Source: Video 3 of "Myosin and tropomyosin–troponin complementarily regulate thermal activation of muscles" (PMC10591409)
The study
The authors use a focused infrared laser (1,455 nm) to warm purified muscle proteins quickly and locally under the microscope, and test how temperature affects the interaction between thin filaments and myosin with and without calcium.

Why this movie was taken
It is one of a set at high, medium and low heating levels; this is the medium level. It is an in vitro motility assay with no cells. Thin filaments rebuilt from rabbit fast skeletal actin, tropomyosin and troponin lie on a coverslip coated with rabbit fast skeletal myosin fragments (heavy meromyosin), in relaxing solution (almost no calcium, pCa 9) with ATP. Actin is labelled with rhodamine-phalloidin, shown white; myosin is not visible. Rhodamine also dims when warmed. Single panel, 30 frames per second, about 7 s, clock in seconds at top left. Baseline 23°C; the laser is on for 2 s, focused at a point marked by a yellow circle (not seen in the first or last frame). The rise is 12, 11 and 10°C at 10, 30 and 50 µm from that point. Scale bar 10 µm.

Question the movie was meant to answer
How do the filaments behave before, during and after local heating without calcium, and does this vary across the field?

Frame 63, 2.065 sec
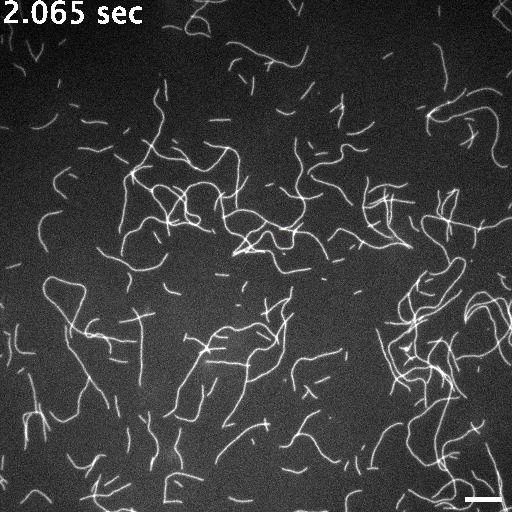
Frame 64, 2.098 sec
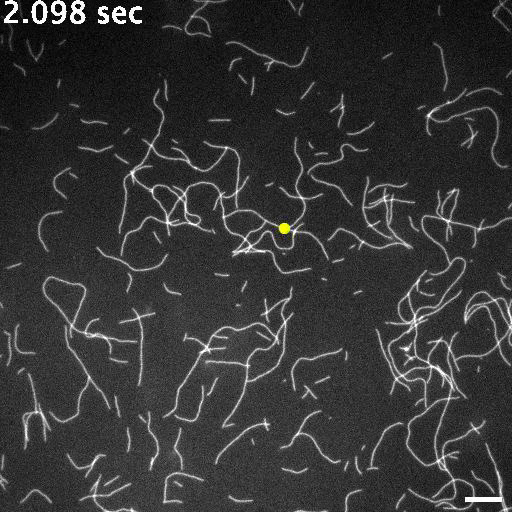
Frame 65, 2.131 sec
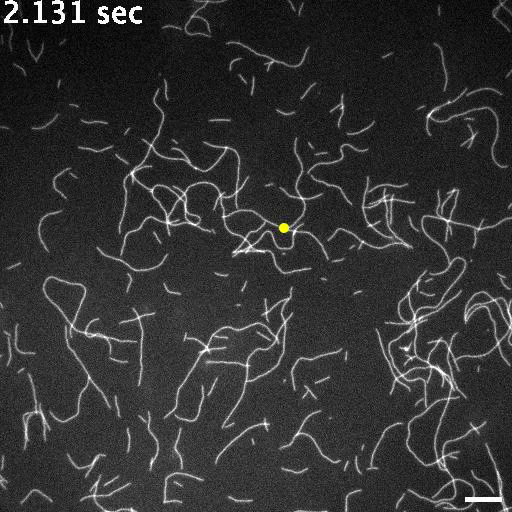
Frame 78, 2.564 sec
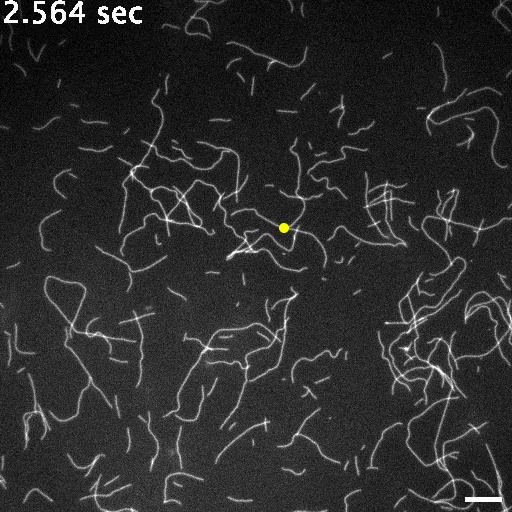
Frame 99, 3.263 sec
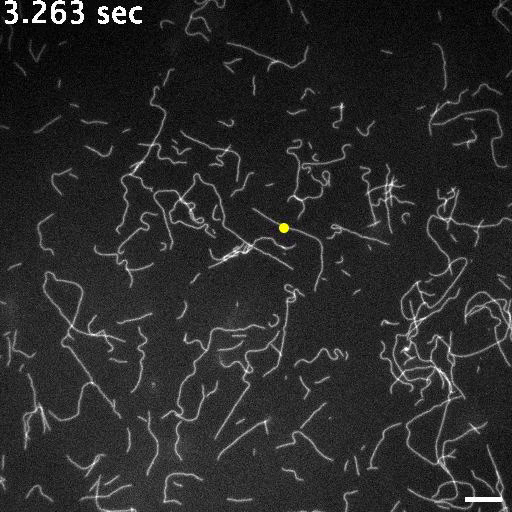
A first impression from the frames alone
Warming to about 33-35°C starts fast sliding without calcium, and cooling stops it at once with no visible after-effect. Frames: filaments only jitter until frame 65, are clearly sliding and buckling by frames 73-78, keep moving to frame 122, and stop within a frame or two of switch-off. Known: at pCa 9 troponin-tropomyosin should block myosin, while strongly bound heads can hold tropomyosin aside. Inference: heat reversibly weakens the block close to mammalian body temperature, and heads bound during the pulse do not sustain activation at 23°C. If intact muscle behaved this way, calcium would not be the only control at body temperature.

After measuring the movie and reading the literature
Heat alone starts muscle filaments sliding, reversibly
Warming calcium-regulated muscle filaments to about 33-35°C makes most of them slide without calcium, and most stop within about a quarter of a second of the heat going off; the paper itself reports the heat effect, and the quick stop is roughly what its temperature curve predicts.

Regulated thin filaments should stay still without calcium, because tropomyosin-troponin blocks myosin. Before the laser they do: 0 of 23 tracked segments near the focus slide. Late in the pulse 25 of 34 do, and 0.2-0.5 s after it 1 of 23. Of 13 filaments followed across switch-off, 12 had dropped below the sliding threshold by then. Onset is gradual: only 2 of 20 move in the first 0.3 s, and recruitment takes 0.5-1 s, inner zone first.

The first reader needs three corrections. The stop takes about 0.1-0.25 s, not one or two frames. Sliding is not confined to 45 µm (12 of 40 beyond it). And there is a visible after-effect: filaments stay bent (about 42° per 3 µm, against 27° before) and keep rearranging slowly without sliding.

Heat-induced sliding repeats in all three other high-heat calcium-free movies (26/30, 40/43 and 57/92 segments) and is absent at three degrees of warming (0/28). With calcium, 36 of 40 already slide before heat. The prompt stop repeats less well: cardiac filaments are still moving in 13 of 19 segments at 0.2-0.5 s. Residual warmth is the likelier reason, since calcium-activated filaments also stay fast, but memory there is not excluded.

The simplest explanation is the authors' own: heat shifts the filament towards its active state. Velocity and mobile fraction climb steeply at 31-35°C, and only 2% of skeletal filaments move at 26°C, so cooling should stop them quickly. One thermometer (static filaments in the low-heat movie) shows most warmth gone in three to five frames. The other, the movie's own brightness, recovers more slowly. Their disagreement means that a short molecular delay can be neither claimed nor ruled out.

What is seen is sliding, its dose dependence and its stopping. What is untested is the cause: calcium release (argued against by 1 mM EGTA and the authors' calculation), partial detachment or loosening of tropomyosin-troponin, and the state of bound heads. Bare actin alone is unlikely, as it slides at 23°C. Nothing here extends to intact muscle; in the paper's myofibrils, shortening was significant at 41.5°C but not at 38.9°C.

The core claim is the paper's headline, in Figs 1-4, S2 and S3, and a review by the same group lists earlier cardiac and fibre work. Only the switch-off time course and lasting bends appear unreported in what I read. The finding is real but ordinary for this paper, so I score it low.

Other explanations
1) Heat-released calcium: about 3%. Against: 1 mM EGTA, no added calcium, and the authors' statement that temperature effects on EGTA barely change free calcium. Not tested by me; the stronger-buffer test cannot be run on these movies.
2) Bare actin or filaments stripped of regulatory proteins as sole cause: about 5%. Against: bare actin slides at 4.3 µm/s at 23°C but 0/23 move before heat; excess Tm-Tn was present. Reversible partial loss during heat is not excluded; it is the authors' mechanism.
3) Convection, drift, lensing: about 1%. Against: motion in many directions with buckling; V4 dims but 0/28 slide.
4) Memory in cardiac filaments: V6 still 13/19 moving at 0.2-0.5 s and 9/23 at 0.5-1.5 s, against 0/17 before. More likely residual warmth (about 80%), because calcium-activated V5 also stays faster (median 8.4 at 0.2-0.5 s, 6.3 at 0.5-1.5 s, against 4.9 before) and 26% of cardiac filaments move at 26°C. Memory is not excluded.
5) Slow shape change after the pulse as residual motor activity: about 25%; passive rearrangement of weakly held bent filaments about 75%. No test separates them here.

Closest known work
PMC10591409 (source, opened): same preparation, movie and main result; what is left is only the switch-off time course and the lasting bends. PMC7179743 (opened, passages; review by the same group): cardiac thin filaments slide above about 35°C without calcium under IR heating (Ishii 2019), human cardiac above 43°C (Brunet 2012), resting force rises in intact and skinned skeletal fibres at 30-40°C (Ranatunga 1994), IR pulses cause reversible shortening of rat myocytes (Oyama 2012). Differs in cardiac proteins, fibres or cells; those originals were not opened. PMC8476120 (abstract only): concerted myosin release from regulated thin filaments at lower calcium, no heat. PMC10630095, the commentary, was unavailable.

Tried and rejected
Frame correlation as a motion measure: confounded by dimming. V5 tracking is sparse during heat (11 segments early) and V5 had no filament trackable across switch-off. Quasi-static prediction with two thermometers: inconclusive about a lag. I expected bends to straighten after switch-off; the angle did not fall. A few segments exceed 1.5 µm/s without heat (V2 2/19 before; V7 14/77 late after), so the threshold has false positives or crowded links. V4's bend angle also drifts from 31 to 35°, so a few degrees of the rise may not be sliding.

